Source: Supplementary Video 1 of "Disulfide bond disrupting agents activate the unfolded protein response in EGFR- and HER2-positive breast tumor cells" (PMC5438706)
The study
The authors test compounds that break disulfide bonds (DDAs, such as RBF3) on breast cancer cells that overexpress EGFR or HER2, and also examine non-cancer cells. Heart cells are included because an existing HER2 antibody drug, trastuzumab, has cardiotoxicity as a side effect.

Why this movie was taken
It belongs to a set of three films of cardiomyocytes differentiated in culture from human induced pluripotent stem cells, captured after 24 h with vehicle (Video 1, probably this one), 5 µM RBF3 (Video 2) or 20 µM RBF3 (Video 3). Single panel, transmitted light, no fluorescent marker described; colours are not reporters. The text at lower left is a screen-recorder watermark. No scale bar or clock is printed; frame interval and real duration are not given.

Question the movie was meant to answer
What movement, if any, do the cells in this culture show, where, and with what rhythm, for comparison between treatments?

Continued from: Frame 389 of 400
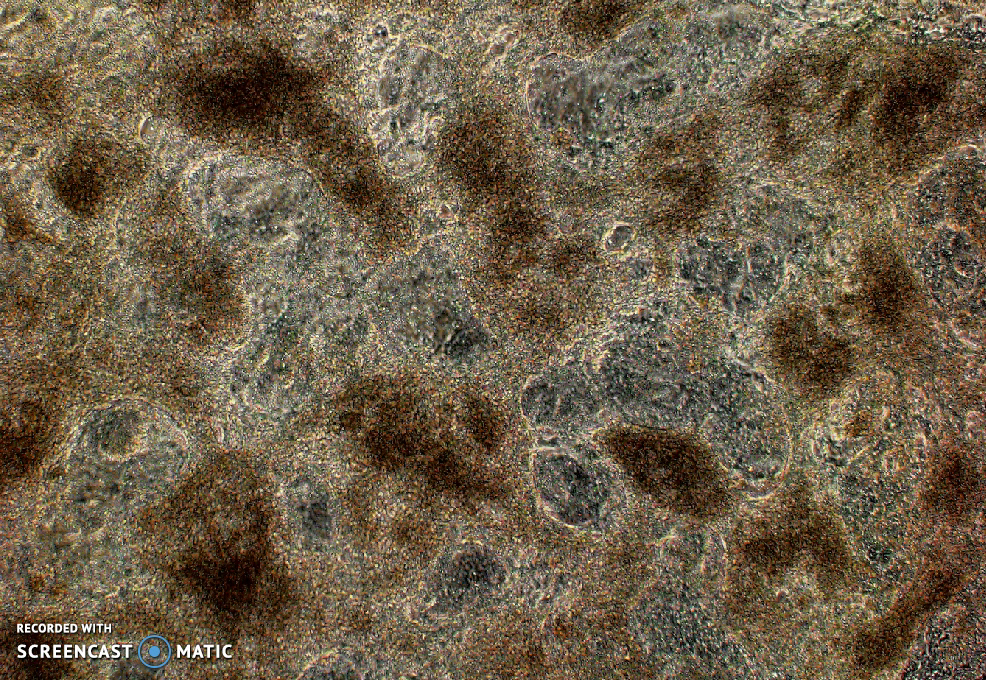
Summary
Heart muscle grown from human induced pluripotent stem cells forms a continuous, uneven tissue of dense mounds, thinner areas and rounded structures. In such cells generally, spontaneous depolarisation admits calcium, sarcoplasmic release amplifies it, myosin shortens the cell, and calcium removal lets it relax.

Here most of the tissue moves rhythmically, but not as one unit. The paired mounds beyond the ring beat about every 13.9 frames, the upper mound and its crescent about every 14.6, and the broad mound by the rounded structures about every 15.9. Each is steady to within about a frame. The central mound and its ring are less regular: mostly 14–16 frames, with five pauses of 21–24 frames (after about frames 19, 86, 142, 254 and 337). Between frames 15 and 375 the paired mounds beat 27 times and the ring 22 times.

Excursions are brief and rests longer, movement does not decline, and the mounds keep their borders and attachments, so contraction left no visible lasting deformation. The film stands still from frame 389 because the recording repeats its last image, not because the tissue stopped.

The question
The movie answers most of it. The culture shows repeated contraction–relaxation nearly everywhere except the rounded structures, which move only slightly and with their surroundings. Three regional rhythms coexist, and a fourth territory, the central mound with its ring, sometimes misses a beat. For the broad mound compare frames 8 (rest) and 12 (displaced); for the ring, frames 80 (rest) and 275 (displaced). Beats per minute need the frame interval.

By file order this is the vehicle film. The other two films of the set also beat: one, probably 5 µM RBF3, at about 13.3 frames across the field; the other, probably 20 µM, at about 17 frames in one part and more slowly and irregularly elsewhere. With one field per condition and unknown frame timing, this shows that beating persists but not that the drug changed its rate. Several rhythms in one field cannot by themselves be called a drug effect, because this probable vehicle film has them too.

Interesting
1. Neighbouring regions keep different rhythms, so their phase drifts: the far crescent moved with the ring at frame 17, about 6 frames after it around frame 142, and with it again near 338. This suggests separate pacemakers with weak coupling between them; immature cardiomyocytes in other work lack extensive gap-junction networks (PMC13271624). Confidence is high for the different rhythms, moderate for weak coupling. Voltage or calcium imaging of all regions, with connexin 43 staining along their borders, would test it.

2. The ring's delay behind the paired mounds grows over several beats, to about 4–5 frames before frames 264 and 347, then a beat is missed and the delay resets. This resembles Wenckebach block at a weak junction, but the ring sometimes leads after a pause, so a local pacemaker that is only partly entrained is also possible. Confidence is moderate for the pattern, low for mechanism. Pacing the paired region at several rates under voltage imaging would test it: conduction block should ease at slower rates.

3. The long-held states in the kymograph near frames 28–37, 262–271 and 344–355 are missed beats in the outlying mound, not merely repeated images, because other mounds contract during each. The central ring misses a beat at about the same times, so the two probably share an input. Confidence is high that the pauses are local, moderate for the shared input. Calcium imaging of both sites with the tissue between them would test it.

